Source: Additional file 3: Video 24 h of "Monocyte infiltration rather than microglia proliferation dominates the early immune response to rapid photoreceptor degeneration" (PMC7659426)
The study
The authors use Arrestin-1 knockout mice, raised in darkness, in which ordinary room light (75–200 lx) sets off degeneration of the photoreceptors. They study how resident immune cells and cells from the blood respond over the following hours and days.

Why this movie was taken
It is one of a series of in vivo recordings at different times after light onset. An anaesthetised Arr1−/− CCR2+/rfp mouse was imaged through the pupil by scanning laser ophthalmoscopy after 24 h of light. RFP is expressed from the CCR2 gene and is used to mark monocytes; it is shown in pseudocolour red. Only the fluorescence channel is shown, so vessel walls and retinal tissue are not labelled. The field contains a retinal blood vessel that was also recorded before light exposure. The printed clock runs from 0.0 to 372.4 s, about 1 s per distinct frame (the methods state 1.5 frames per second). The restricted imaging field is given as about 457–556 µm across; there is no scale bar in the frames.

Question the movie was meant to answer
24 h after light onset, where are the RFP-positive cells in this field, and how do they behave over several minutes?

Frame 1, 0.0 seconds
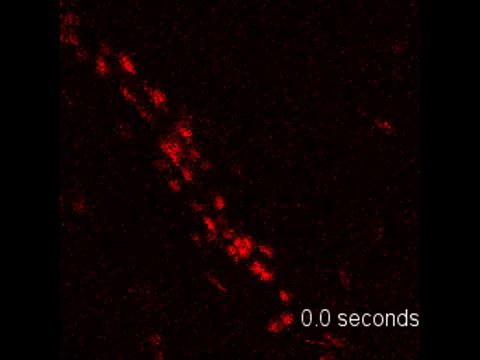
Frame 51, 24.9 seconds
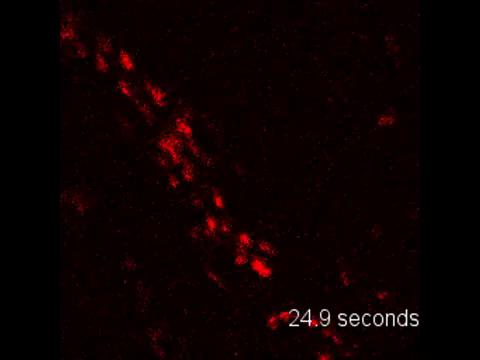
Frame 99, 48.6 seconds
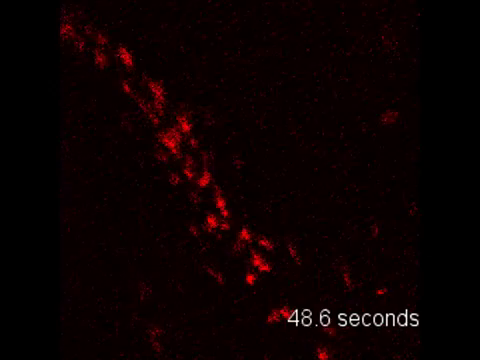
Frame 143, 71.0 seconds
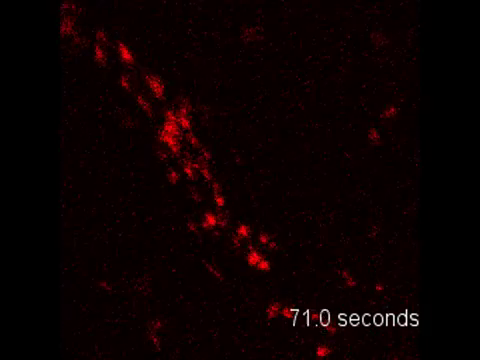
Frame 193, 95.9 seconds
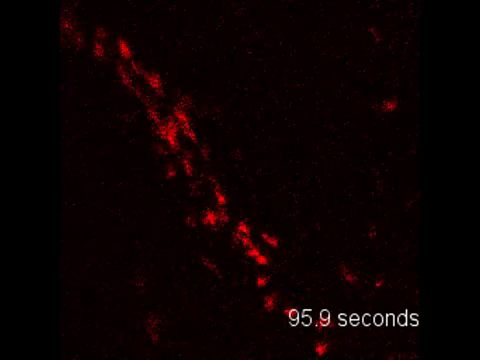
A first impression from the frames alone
Slow cells converge on the pair from both sides, forming one compact group. Frames: the upper midway cell moves with the traffic and closes onto the cell just before the pair, while the lone cell moves against the traffic and joins the pair from the other side. Over six minutes, separated residents become a short, nearly continuous group. Inference: opposite movement toward one place is hard to explain by flow alone. It suggests a local cue, such as a chemokine or adhesion-molecule hotspot, an exit portal, or attraction between the cells themselves. This could be the earliest stage of a focal exit site, although no exit was seen. With only two or three converging cells, chance is possible.

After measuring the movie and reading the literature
One immune cell crawls upstream, others drift down
In an inflamed mouse retina, one of six slow-moving CCR2-positive cells in a vessel creeps against the blood stream and meets two parked cells, while the other five creep downstream; a special gathering point is not shown.

First, what is missing: no exit was seen, no molecule or vessel wall is labelled, and only one 24 h movie was available, so a focal cue cannot be tested here.

After a day of light this retinal vessel carries fast rollers, parked cells and slow crawlers. The first reader saw slow cells close on a parked pair from both sides. The field drifts about 50 px, so I corrected it with three fixed landmarks; six parked cells not used for this then stay within 3 px, though two others shift 7-8 px.

The movements survive. Rollers run down-right, toward the optic disc, so the vessel is probably a vein. One cell waits for a minute and then creeps upstream at a steady 7-9 px/min, about 10 um/min, until it lies 6-7 px from the pair, still visible as a third peak. Rolling cannot carry it upstream, so it is probably crawling actively, inside or just outside the wall. An upper midway cell creeps downstream to the parked cell before the pair; a lower one comes level with it but about 20 px to one side. About 30 px still separates that parked cell from the pair.

The meaning is less special. Of six clear crawlers, five go downstream, wherever they lie. Those arriving from above do what the others do. The upstream cell's own neighbour is the telling case: they begin 13 px apart, one goes upstream, the other downstream, and the second closes from 56 to 12 px on another parked cell. That is the chance encounter elsewhere that the reader said would weaken the idea.

Some measurements lean the other way. Three of six crawlers end in the chosen stretch, against about one expected (p 0.04-0.06), and five of six end near a parked cell (p 0.05-0.16). The roller lag is slightly longer at the pair. The site was chosen after the fact and these tests are coarse.

The 0 h movie has no comparable crawlers; the 48 h movie cannot test the site. The source paper reports adhesion, slow rolling, pausing and extravasation, but I found no upstream movement or convergence in text searches or Figs 2, 3 and 7. In spinal cord vessels 20-35% of crawling monocytes went against the stream (PMC5332504), so one in six is expected. Neutrophils crawl upstream to exit hotspots in vitro (PMC10503216), which keeps that reading alive.

Conclusion: the opposite movements are real; the upstream cell is a retinal example of known behaviour; a focal cue is about one in ten.

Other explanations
1. Local adhesion or chemokine hotspot, or exit portal (about 10%). Needed tests: exit at the site, stained ICAM/CCL2, many crawlers scored; none can be run here. FOR: 3 of 6 crawlers end in one stretch (p 0.04-0.06, post hoc); roller lag 3 frames there versus 1-2 elsewhere, a coarse measure confused by parked cells. AGAINST: 0 exits seen; nearby lone-cell neighbour leaves downstream; no speed change on approach.
2. Attraction between cells (about 5%). AGAINST: two neighbours 13 px apart separate in opposite directions.
3. Drift or tracking artefact (under 3%). AGAINST: distance to the pair, independent of drift, falls 40 px; unused parked cells mostly stay within 3 px.
4. Upstream cell is outside the vessel lumen (about 20%, compatible with the main reading). FOR: about 10 px off the midline. Vessel wall unlabelled, so undecided. It would remove the conflict with flow altogether.
5. Joining is overlap in projection of cells on different walls: cannot be excluded, no depth information.

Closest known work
Nearest: PMC5332504 (passages opened): CX3CR1-GFP monocytes crawl inside spinal cord vessels in EAE, about 20% to 35% against the stream. Same: monocyte-lineage reporter, CNS vessels, upstream crawling. Left as new: one such cell in a retinal vessel during sterile photoreceptor degeneration, with a CCR2 reporter.
PMC10503216 (passages opened): in vitro, 50% of long-crawling neutrophils go against flow before exit; needs ICAM2. Other cell type.
PMC6456621 (passages opened): neutrophil exit hotspots, usually one or two per 100 um of venule.
PMC10651737 (passages opened): review saying monocytes had not been shown to go upstream; conflicts with PMC5332504.
PMC13700212 (passages opened): proposed retinal venular gates near perivascular macrophages.
PMC8485030 (passages opened): patrolling monocyte speeds, about 9-10 um/min.
PMC11473146 (abstract only): retinal perivascular macrophages regulate infiltration.

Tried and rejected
Drift as cause of the upstream motion: rejected. Clock overlay mistaken for cells: masked by green channel. An automatic track at (198,164) mixing faster cells was excluded. Acceleration toward the pair: a centroid tracker gave -2.4, -8.3, -6.0, -9.3 px/min, but the peak-linked track shows a 60 s wait and then near-constant speed. Roller slowing: too coarse. Contact shuffling: borderline, post hoc. 48 h exit focus: fields not registered, too crowded. Checks failed and was replaced by a check.

